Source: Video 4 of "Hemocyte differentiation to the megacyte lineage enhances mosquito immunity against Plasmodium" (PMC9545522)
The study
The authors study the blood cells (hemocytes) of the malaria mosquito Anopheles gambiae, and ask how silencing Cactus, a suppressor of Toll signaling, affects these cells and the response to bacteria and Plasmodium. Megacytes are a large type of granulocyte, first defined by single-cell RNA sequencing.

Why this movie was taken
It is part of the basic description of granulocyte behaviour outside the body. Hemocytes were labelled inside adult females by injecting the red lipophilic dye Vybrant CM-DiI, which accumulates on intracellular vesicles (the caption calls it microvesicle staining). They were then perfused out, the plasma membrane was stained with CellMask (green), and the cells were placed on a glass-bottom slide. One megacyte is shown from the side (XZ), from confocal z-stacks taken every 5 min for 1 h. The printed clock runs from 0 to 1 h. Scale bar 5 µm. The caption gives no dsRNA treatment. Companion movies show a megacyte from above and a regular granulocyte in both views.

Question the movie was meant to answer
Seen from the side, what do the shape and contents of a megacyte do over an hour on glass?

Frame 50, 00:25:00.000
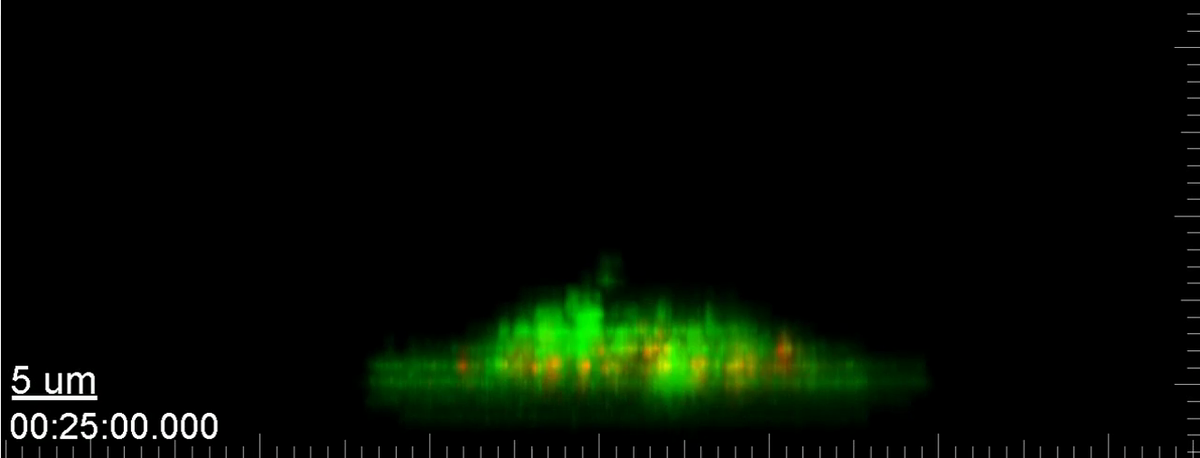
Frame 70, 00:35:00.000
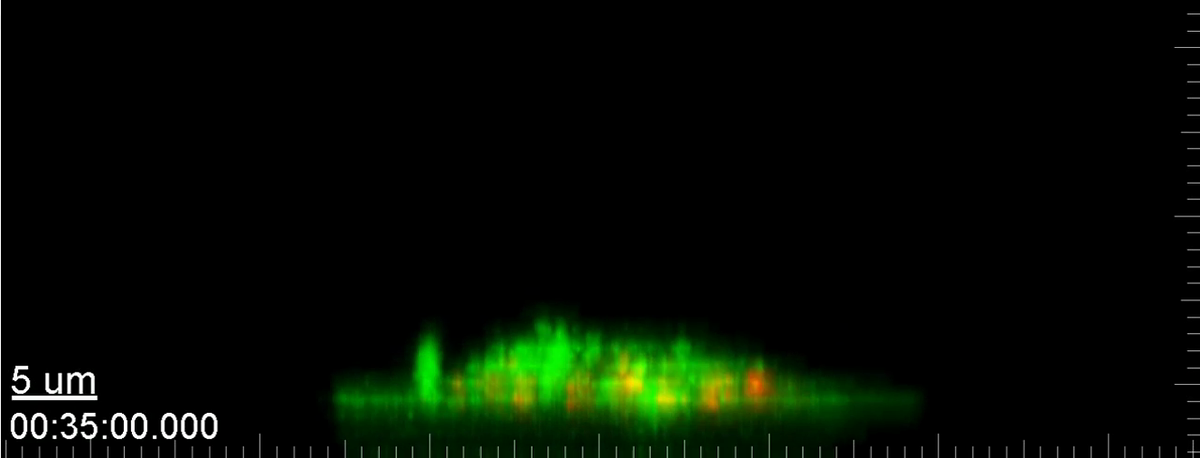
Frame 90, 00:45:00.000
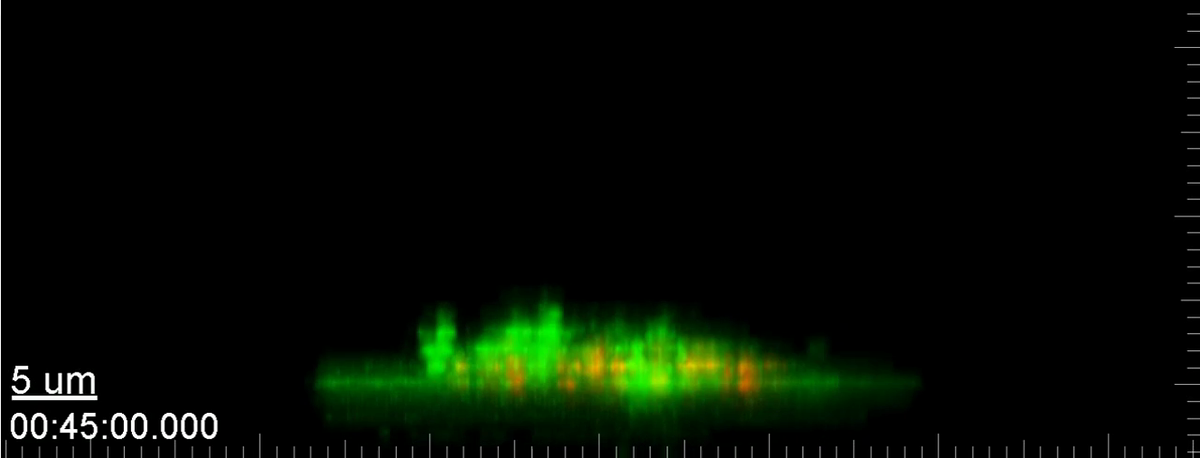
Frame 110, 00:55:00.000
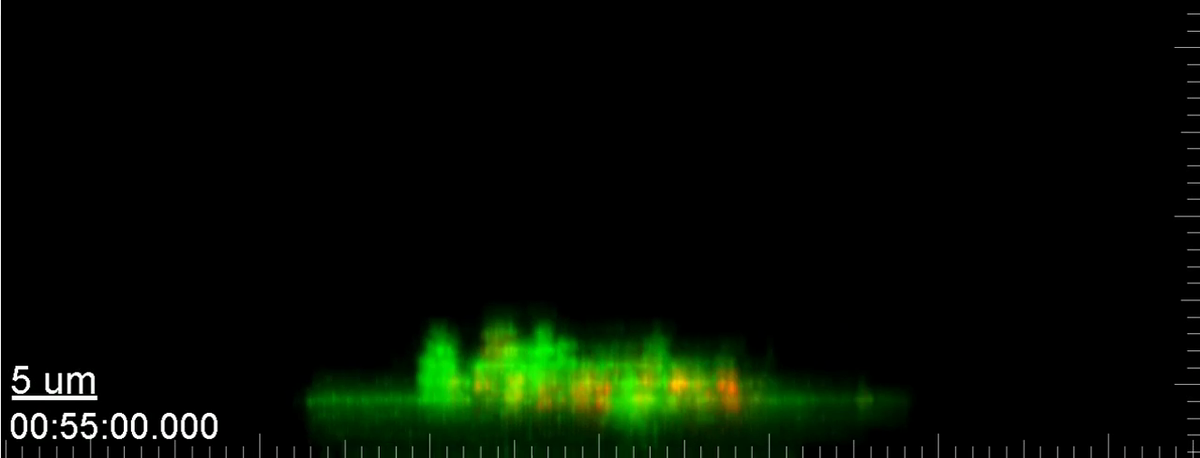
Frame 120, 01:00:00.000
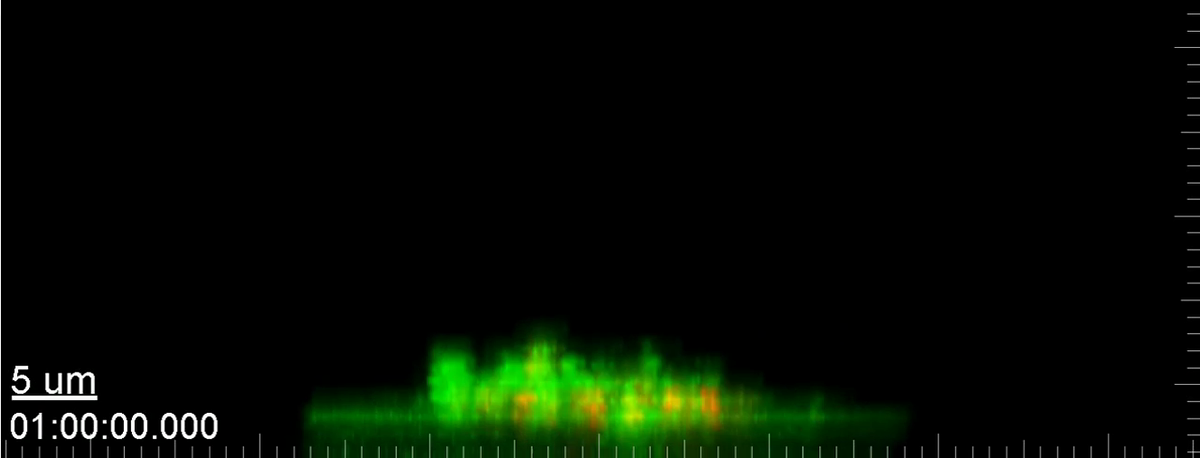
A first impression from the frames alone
An upright CellMask-rich structure appears on the lamella, moves inward, slows where the vesicle-rich body begins, then broadens and joins it. Frames: the structure is absent at 25 min. At 30 min it stands about 4 µm tall and 3 µm behind the margin, with no obvious DiI. Its distance from the margin grows by roughly 2.5 µm in the next five minutes, then by about 1 µm or less per step. From about 40 min its distance to the crest hardly changes. By 55-60 min it is wider and stained membrane fills the gap to the body. Established: retrograde flow carries ruffles and surface-bound particles inward and usually slows near the lamella-body boundary. Inference: this is either a dorsal ruffle or a membrane clump caught from the medium. If it is a clump, a megacyte may use spreading to sweep the surface and deliver material to its organelle-rich body, an early step of phagocytic handling. Off-cell objects were removed from the display, so the arrival cannot be judged.

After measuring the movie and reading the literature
Object moves inward across a flattening mosquito megacyte
As one giant mosquito blood cell flattens on glass, a membrane-stained object near its edge moves towards its vesicle-rich centre and slows; in the top view one outside clump makes the same trip, but five other outside particles that reached the edge did not, so a general debris-sweeping role is not shown.

As a megacyte flattens on glass it spreads a thin, vesicle-poor skirt around a vesicle-rich centre. At 25 min the left skirt is bare; at 30 min a bright CellMask-stained object about 1.5 µm wide lies 3.4 µm inside the edge. In the next half hour its distance to the crest falls from 9.3 to 5.2 µm, by 1.9 µm in the first five minutes and about 0.3 µm per step at the end. About half of its growing distance from the edge is the edge advancing in the display. It has almost no DiI until 55 min, it widens, and the gap to the body fills from 5% to 61% of its brightness. Its upright look owes much to axial blur, and contact with the body is seen only in projection.

What is it? The decisive tests are absent: no actin, uptake or cargo label, and no view of its arrival. The top-view movie, probably of the same cell, gives one clear precedent. A lobed clump lies clear of the cell at 0 min, is touched at 5-10 min and lies inside the outline by 20-30 min, displaced 6.3 µm relative to one static object. Two small spots, first seen already inside the edge, move 3.5 and 4.2 µm inward and slow.

The full count is less flattering. Of six objects first seen outside, one was carried in; of about eleven at the edge, three travelled far, two moved less, one was overrun but stayed fixed to the glass, and five vanished between frames. In the dsCactus movie a clump stays at the edge throughout. Megacytes therefore cannot be said to sweep the surface in general; regular granulocytes touched no debris, so nothing can be said about cell type.

I favour captured debris moved by retrograde flow for this one structure (about 55%), over a ruffle (18%), the cell's own material (17%) or a position or drift artefact (7%). Own material stays open because Figure 4C shows bodies of similar size attached to megacytes. The paper prints the structure and the clump in Figure 3C, without comment in the passages read. Inward transport of surface-bound beads that slows towards the cell centre is known, as is macrophage pick-up of bacteria from glass. What is left as new is one modest instance in a mosquito megacyte.

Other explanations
(a) Dorsal ruffle or membrane fold, about 18%. For: no DiI at first, inward and slowing. Against: one compact body persists 30 min with no following waves. Height is no evidence, because of axial blur. (b) The cell's own material, either an endocytic compartment or a vesicle being extruded at its surface, about 17%. For: the two video 3 spots first appear inside the margin; Figure 4C shows 1-2 µm mitochondria-like bodies attached to the surface of dsCactus megacytes, a similar size. Against: the signal peaks 1.1-2.0 µm above the lamella plane, against an internal compartment; extrusion near the edge followed by inward motion is not shown anywhere. (c) Beside the cell in Y, fixed to the glass, or drift, about 7%. For: no static reference in video 4; one video 3 particle does stay fixed while overrun, which would raise its distance from the margin. Against: the structure approaches the crest in every interval. Part of that could be the body shifting left over it (red centre of mass 639 to 607 px), though the structure itself moves right 42 px. Other, about 3%.

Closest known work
Nearest opened: PMC5299216: beads at the fibroblast lamellipodial edge are carried rearward by actin flow, and its introduction says small surface-bound objects travel towards the nucleus and flow slows in the lamellum. Same: inward transport and slowing. Differs: defined beads, vertebrate cell, mechanism tested. PMC3791455 (opened): macrophage lamellipodia lift and engulf surface-bound E. coli. Same: phagocyte lamella collects from glass. Differs: bacteria, engulfment shown. PMC6889498 (opened): cricket granulocytes gather beads and cells with sticky nets. Same: insect granulocyte in culture. Differs: nets, not a lamella. PMC4398973 (abstract only): actin retrograde flow in Drosophila hemocytes, no cargo mentioned. PMC2535565 (abstract only): fast and slow flow zones. Left as new: only the instance in a mosquito megacyte; none of seven searches returned one.

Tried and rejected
General sweeping by megacytes: rejected as a claim after counting fates. Matching videos 3 and 4 by projection at all angles: broad plateau (green 0.83-0.88, red about 0.8 at 200-260 degrees), margins best at 205 degrees with 0.87 µm residual, but no spot track reproduces the structure, so no object identity is claimed. Checks crashed or included the ruler frame and were redone. In a check the 50 min row picked another bump and the 55-60 min widths ran into the body; a check replaces them. Top-left debris moved and was not used as a reference; the reference is a single steadier object at top right, so glass-frame displacements rest on one object.

